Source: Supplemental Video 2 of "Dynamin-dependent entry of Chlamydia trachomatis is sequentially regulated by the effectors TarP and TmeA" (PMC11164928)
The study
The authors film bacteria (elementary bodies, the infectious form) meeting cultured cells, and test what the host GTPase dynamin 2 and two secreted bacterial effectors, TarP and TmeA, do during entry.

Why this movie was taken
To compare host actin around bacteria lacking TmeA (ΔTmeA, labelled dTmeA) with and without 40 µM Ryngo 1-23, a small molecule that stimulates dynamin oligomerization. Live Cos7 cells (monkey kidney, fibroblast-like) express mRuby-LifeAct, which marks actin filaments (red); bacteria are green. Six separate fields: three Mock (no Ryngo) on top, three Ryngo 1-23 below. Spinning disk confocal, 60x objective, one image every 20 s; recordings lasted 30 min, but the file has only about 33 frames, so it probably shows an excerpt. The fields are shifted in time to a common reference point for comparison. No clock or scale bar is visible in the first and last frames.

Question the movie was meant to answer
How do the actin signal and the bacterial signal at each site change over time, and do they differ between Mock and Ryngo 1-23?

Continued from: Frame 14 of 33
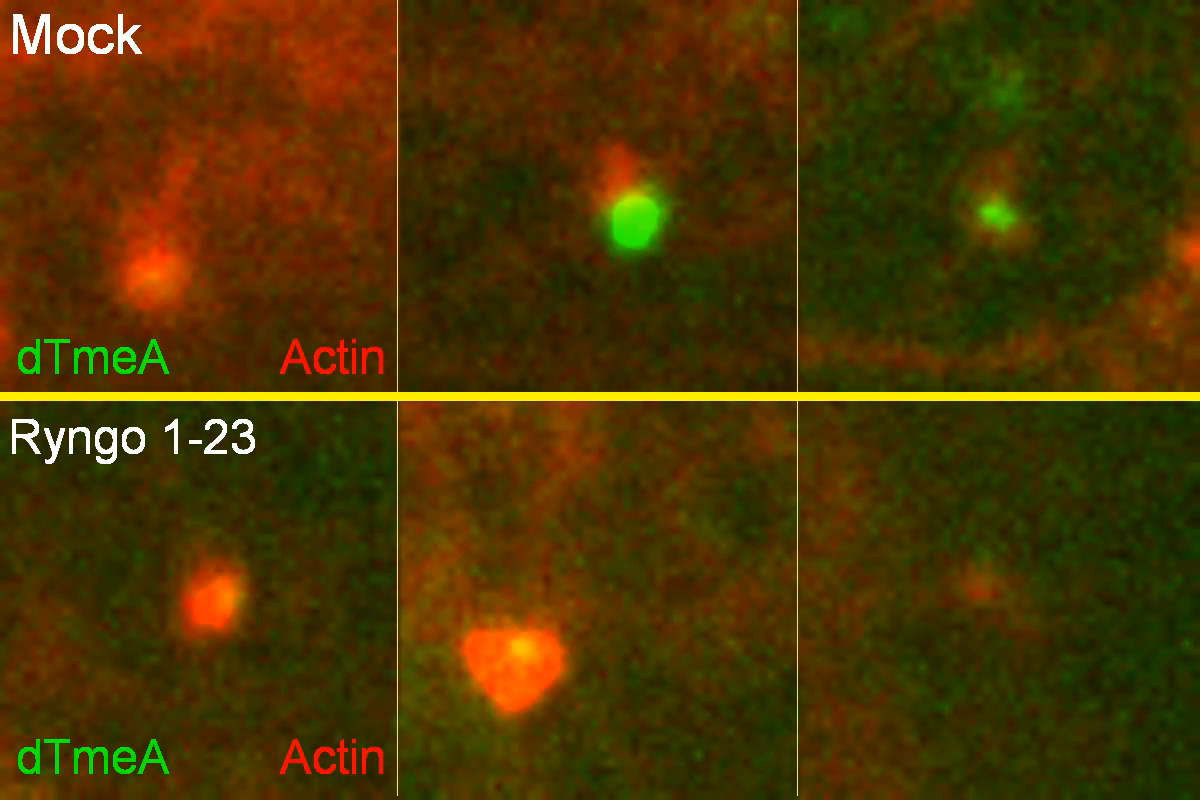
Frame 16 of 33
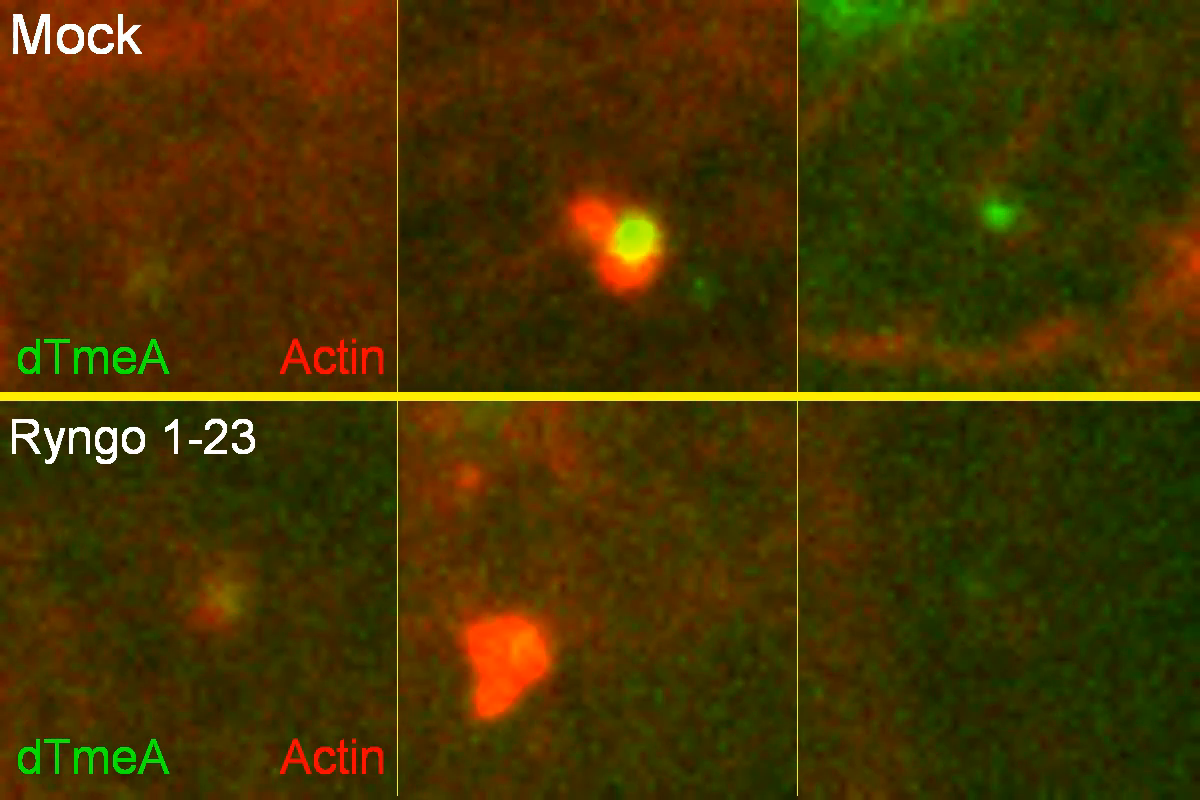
The second Mock cell launches a second, stronger wave of actin assembly around its bacterial clump, while the other older sites finish clearing theirs. Within 40 s LifeAct more than triples, spreading along the clump and then forming two intense lobes on different sides that overlap the bacterial signal. Over the same 40 s the clump, steady until now, loses about a quarter of its apparent area and signal, as if part of it were being drawn out of the plane. If the body is a clump, several elementary bodies may be injecting TarP at separate contacts; renewed signalling at one contact is also possible. This corrects my claim that site age governs actin loss, because an old site can restart.

Actin at the first Mock site disappears, leaving only a weak bacterial trace, and the first Ryngo bacterium keeps a small remnant at its edge. The third Ryngo site also loses its actin, but a very faint bacterial trace hints that its bacterium may still be there. Such dimming fits movement inward, or simply out of focus. The younger Ryngo patch stays intense but narrows into a pointed wedge, so its network is being remodelled rather than cleared. Both conditions now include cleared and active sites.

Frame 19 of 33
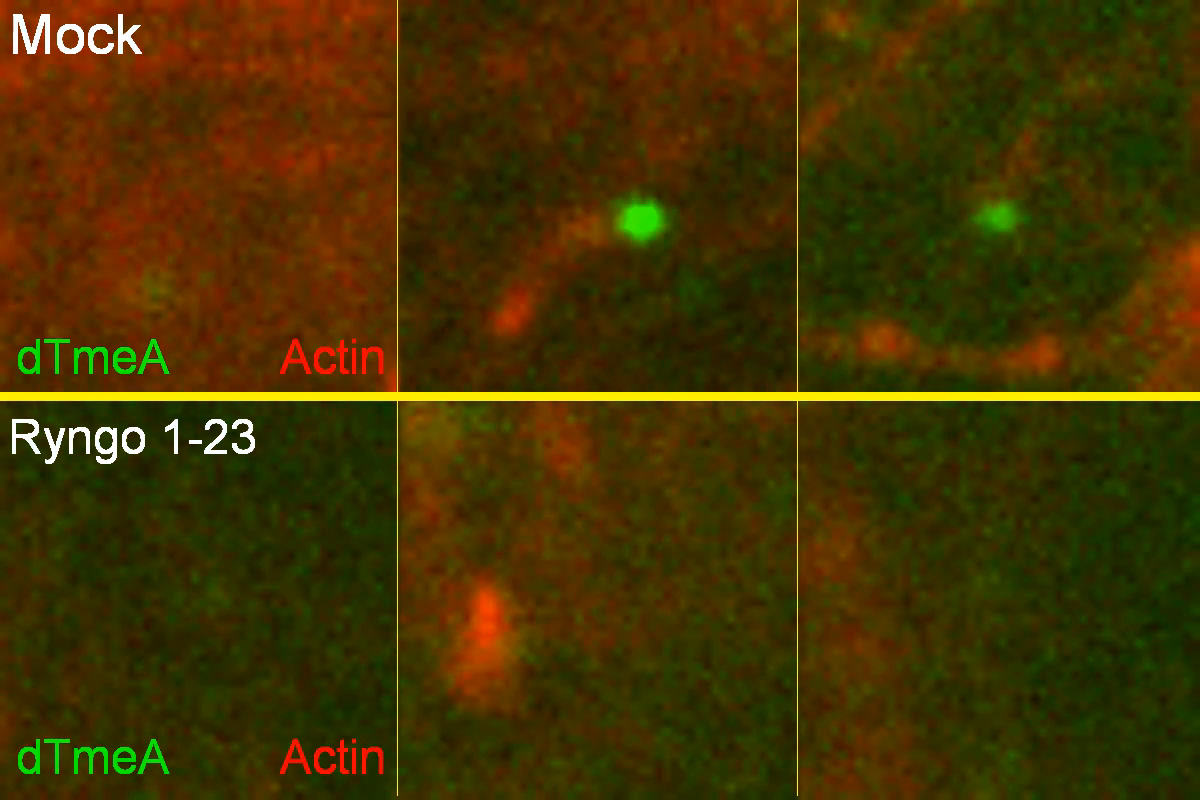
The host cells are now clearing the last two large actin patches, one in each condition. In the second Mock cell, the renewed wave is short-lived: within 20 s its two lobes become one round mass beside the clump. LifeAct then stretches away and thins to a curved strand with a brighter far end, probably a retracting fold or a network flowing inward as it disassembles. This rapid merging weakens my idea of separate bacterial contacts. The clump stays close to its place but keeps shrinking, and now holds less than half the signal it had before the wave. Strong actin assembly is thus followed by bacterial loss from the plane here, which fits engulfment of part of the clump, although release of bacteria or a change of depth would look the same.

The younger Ryngo patch holds for 20 s, then shrinks and dims roughly two minutes after onset, much like the older sites, so Ryngo does not make it persist. Its bacterium is reduced to a trace.

The first Ryngo bacterium loses its actin remnant and fades in place to a trace about as weak as the first Mock bacterium's, and the third is barely discernible. The other two Mock fields keep bright bacteria. Faster uptake under Ryngo would fit, but one Mock site behaves like the Ryngo ones, and detachment or focus could also explain this.

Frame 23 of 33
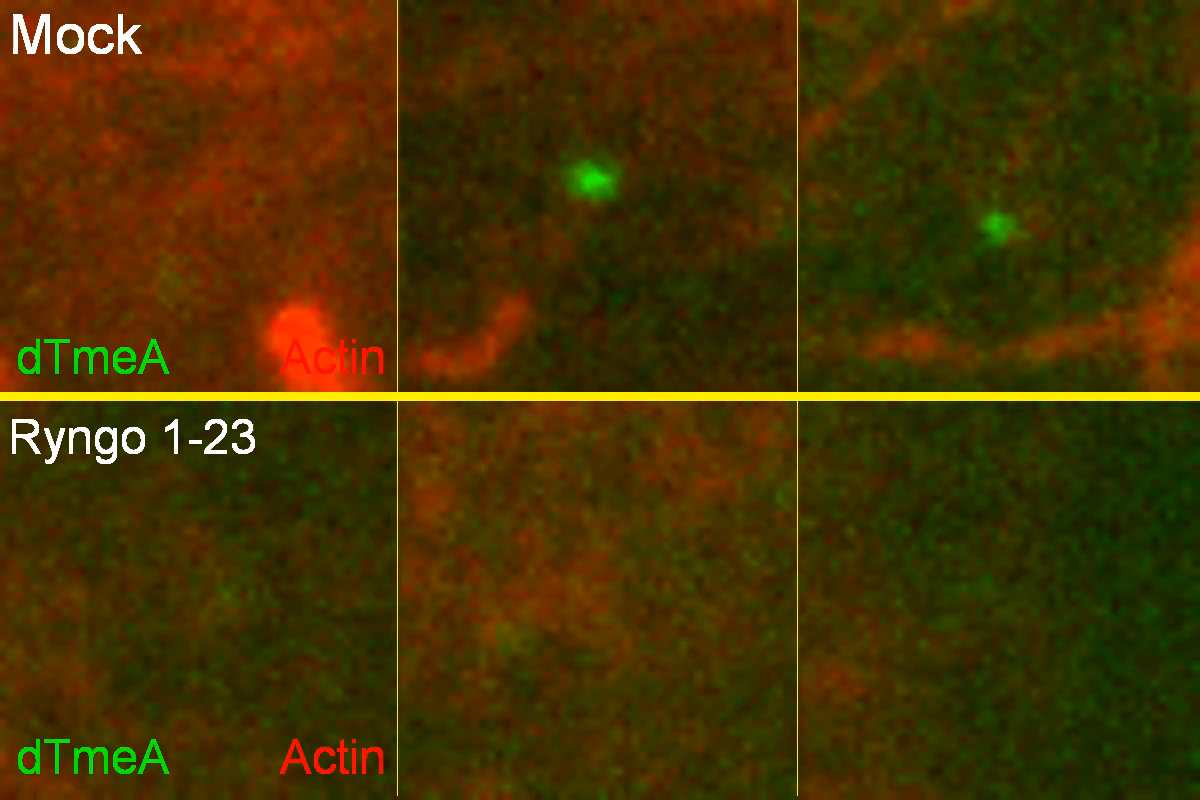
The Ryngo cells finish dismantling their entry actin. At the younger second-field site, LifeAct fades stepwise over about 60 s to background, roughly 200 s after onset. The neighbouring patch took about 100 s, so the drug imposes no fixed lifetime. This slower loss suggests that residual nucleation partly offset debranching and severing.

In the second Mock cell, the strand separates from the clump and persists as a curved rod, moving and bending away; it now looks more like a separate bundle or membrane fold than actin retracting at the contact. The clump drifts steadily the opposite way and goes on dimming. Surface movement, transport after uptake or a focus change could explain this.

A new saturated actin patch shows up within 20 s in the first Mock cell, away from its faint bacterium. It touches the border of the imaged area, so it may have formed outside and moved in. No bacterium is visible there, so entry or an unrelated ruffle is possible.

Faint traces at the first Ryngo site and the younger second-field site match the one left at the first Mock site. These bacteria probably remain, perhaps deeper, rather than having detached.

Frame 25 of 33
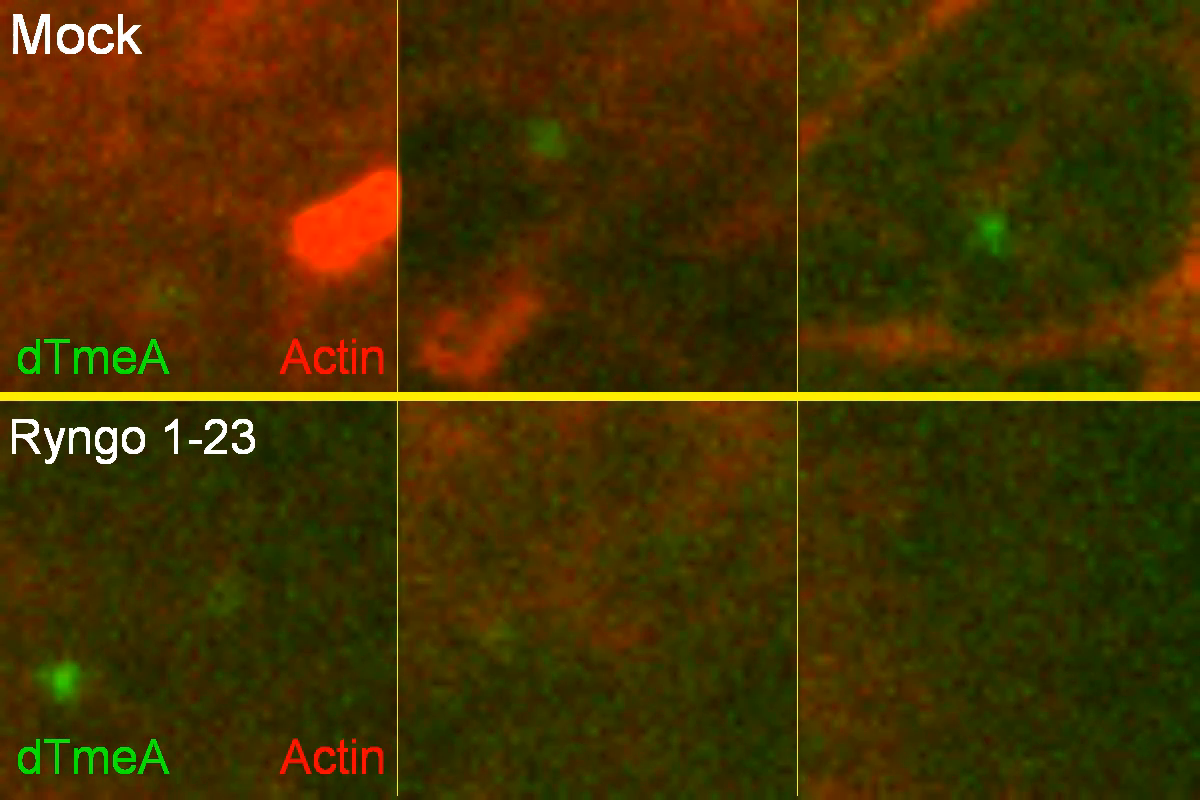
The first Mock cell is moving a zone of actin assembly along its surface rather than holding it at one entry site. LifeAct narrows into a dimmer hook within 20 s, then re-forms as a saturated, thicker body farther along while the original position clears. Assembly at the front with loss behind resembles a travelling ruffle or fold. No bacterium is visible in it, so I would now favour a ruffle over entry, though an out-of-focus bacterium could be driving it.

In the second Mock cell, the actin rod curls into a hook as the clump drifts farther away and dims sharply. Their separation supports a fold or bundle no longer linked to the bacteria.

A new bacterium appears in the first Ryngo field and nearly holds its place without recruiting actin, consistent with fresh attachment. It is crisp while the earlier bacterium remains a faint trace, so general defocus does not explain that dimming; a different depth or bleaching could. The third Mock bacterium persists without a distinct patch.

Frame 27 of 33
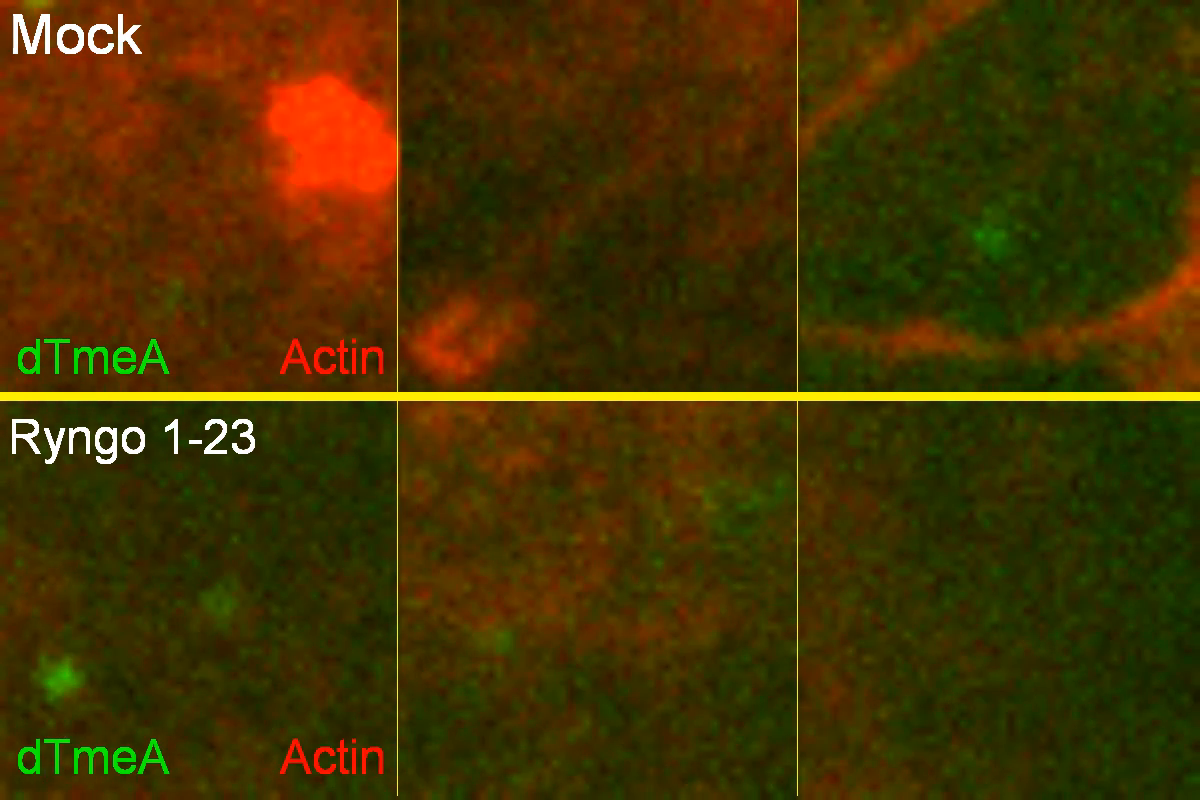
The first Mock cell keeps its actin wave travelling and enlarges it: LifeAct advances along the surface over 40 s, nearly triples in area as it broadens from a smooth body into a lobed mass, and leaves a fading haze over the area it vacates. This polarity fits branching at the front with debranching and severing behind, and it strengthens the ruffle reading, since still no bacterium is visible in it.

In the second Mock cell, the last faint remnant of the bacterial clump vanishes within 20 s, without gathering new actin. This ends a decline that began with the second actin wave, more than 200 s ago. The actin hook stays visible and curls into a U, so a focus shift of the whole field is unlikely. Slow passage out of the plane fits, whether by uptake of parts of the clump or by release from the surface; the movie cannot tell these apart.

The third Mock bacterium, bright long after its actin cleared, also dims, to about a third of its starting signal and with a hazier outline. Bleaching should not act so suddenly, so it is probably changing depth. The older bacterial traces in the first and second Ryngo fields persist. All sites now show bacterial loss, but two Mock sites lost theirs later. The newer Ryngo bacterium still recruits no actin.

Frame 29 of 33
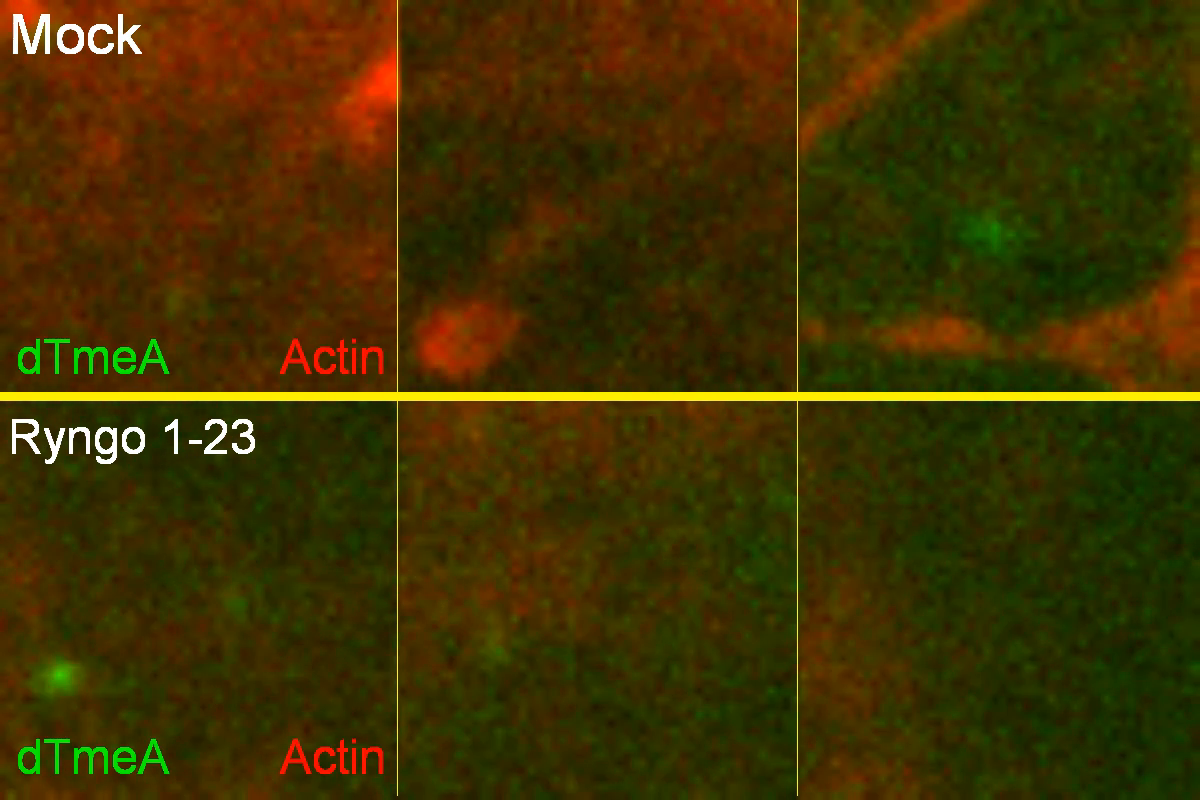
The first Mock cell keeps its actin wave moving away from the old entry site and clears filaments behind it. LifeAct loses its rear portion and leaves a haze that fades within about 20 s, as expected when branching continues only at the front. The wave is also leaving the imaged area, so its shrinkage cannot all be read as disassembly.

In the second Mock cell, the curled actin hook closes and its hollow centre largely fills, leaving a compact oval. A fold rolling up or collapsing on itself would do this. No bacterium is visible there and the lost clump does not return, so this is probably membrane remodelling after the contact ended.

The newer Ryngo bacterium has stayed in place for about 100 s without recruiting actin, longer than its second-field counterpart may have waited, so stable contact under Ryngo does not guarantee prompt nucleation. The third Mock bacterium likewise remains bare and dim. The older Ryngo traces flicker from one time point to the next but stay where they were, as does the one at the first Mock site, so these bacteria have probably moved deeper rather than left.

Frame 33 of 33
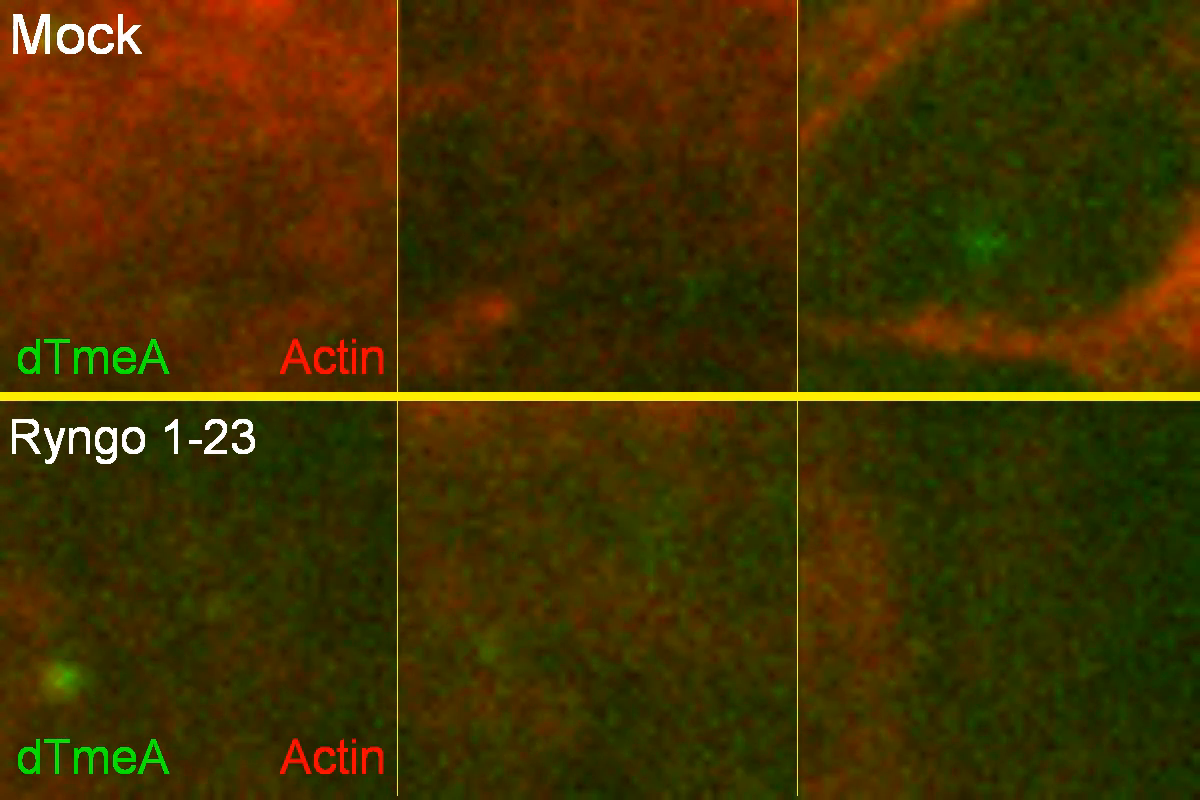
The second Mock cell abruptly dismantles its actin fold. LifeAct first re-forms a rim around a dimmer centre, so the filling I described earlier was temporary. The rim breaks into lobes, then within 20 s collapses to a small spot with a faint tail. A circular ruffle or macropinosome-like cup losing its coat could look like this, though no bacterium is visible in it and closure is not shown. In the first Mock cell, the wave leaves view or disassembles, while diffuse cortical actin rises elsewhere.

The newer Ryngo bacterium has now stayed about 180 s without a clear patch; slight LifeAct overlap at the end is too weak to call recruitment. The third Mock bacterium also remains bare and dim.

Overall, ΔTmeA bacteria elicit transient actin in both conditions, and its lifetime does not separate them: about 120 to 200 s at four Ryngo sites, about 160 s at two Mock sites, longer at the one that restarted. The bacterial signal differs more. It halved roughly 60 to 140 s after actin onset under Ryngo, but after about 160, 220 and 380 s in Mock. That fits faster uptake after actin recruitment when dynamin assembly is stimulated, but three fields each, saturation and single planes cannot establish a drug effect.

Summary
Chlamydia elementary bodies on Cos7 cells inject effectors that make the host polymerize actin where they touch its membrane. These bacteria lack TmeA, so TarP, signalling to Arp2/3 and formins (PMC12203932), probably drives this. At 20 s per frame, bacteria sat without lasting patches for roughly the first 100 s. Between about 100 and 140 s LifeAct rose abruptly at contact sites in both conditions, a shared timing set by alignment. By 180 to 200 s actin partly surrounded or covered several bacteria, as a cup or membrane folds would. Disassembly, presumably by debranching and cofilin severing, followed: the first Mock and third Ryngo patches were gone by about 280 to 300 s. A neighbouring Ryngo bacterium gained its own patch at 220 s and lost it by about 420 s, so control was local. Actin beside the second Mock clump restarted near 280 to 300 s, and the clump lost half its signal during that wave. By 640 s entry-site actin was gone; several bacteria remained as faint traces, and a newly attached Ryngo bacterium stayed essentially bare.

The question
The movie answers this partly. Actin rises and falls at every original site, and its duration does not separate the conditions: about 120 to 200 s at four Ryngo sites, about 160 s at the first and third Mock sites, longer at the second because it restarted. Three Ryngo patches and the first Mock patch were similarly large; the third Mock patch was weaker. Bacterial signal differs more. It halved about 60 to 140 s after actin onset at all four Ryngo sites, but after about 160 s in the first Mock field, 220 s in the second (gone by frame 26) and 380 s in the third, long after its actin had cleared. Traces outlasted the actin at the first Ryngo, younger second-field Ryngo and first Mock sites. In a companion movie, wild-type bacteria without Ryngo also fade to a lasting trace as their actin peaks. The difference fits published work that ΔTmeA uptake is protracted and is restored by Ryngo, downstream of dynamin 2 recruitment (PMC12203932). Here it is only suggestive: three fields per condition, saturation and single planes prevent ranking peaks or telling uptake from a change of depth.

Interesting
1. Bacteria differ in triggering actin. Under Ryngo, one waited about 40 to 80 s after appearing, while another stayed about 180 s without a clear patch. Effector delivery may be rate-limiting, or the second may be one of the inert particles that a companion movie shows to be common at later times. The difference is clear, the cause a guess. Test: image a TarP secretion reporter with LifeAct and measure each lag.

2. An entry site can restart, and bacterial signal is lost as it does. The second Mock clump regained strong actin near 300 s after a first, weaker phase, and lost half its signal within 80 s. Another bacterium in the clump, or renewed signalling after a failed attempt, could drive this. The restart and loss are clear, the cause and uptake uncertain. Test: super-resolution volume imaging, with inside/outside bacterial staining after fixation.

3. Actin structures appear or persist away from visible bacteria. A travelling mass came into view in the first Mock cell at about 440 s, and the second Mock strand separated from its clump, curled and collapsed. These may be ruffles or macropinocytic folds, moderately likely; a link to infection is weak. Test: image a membrane marker and fluorescent dextran in three dimensions, comparing uninfected cells.

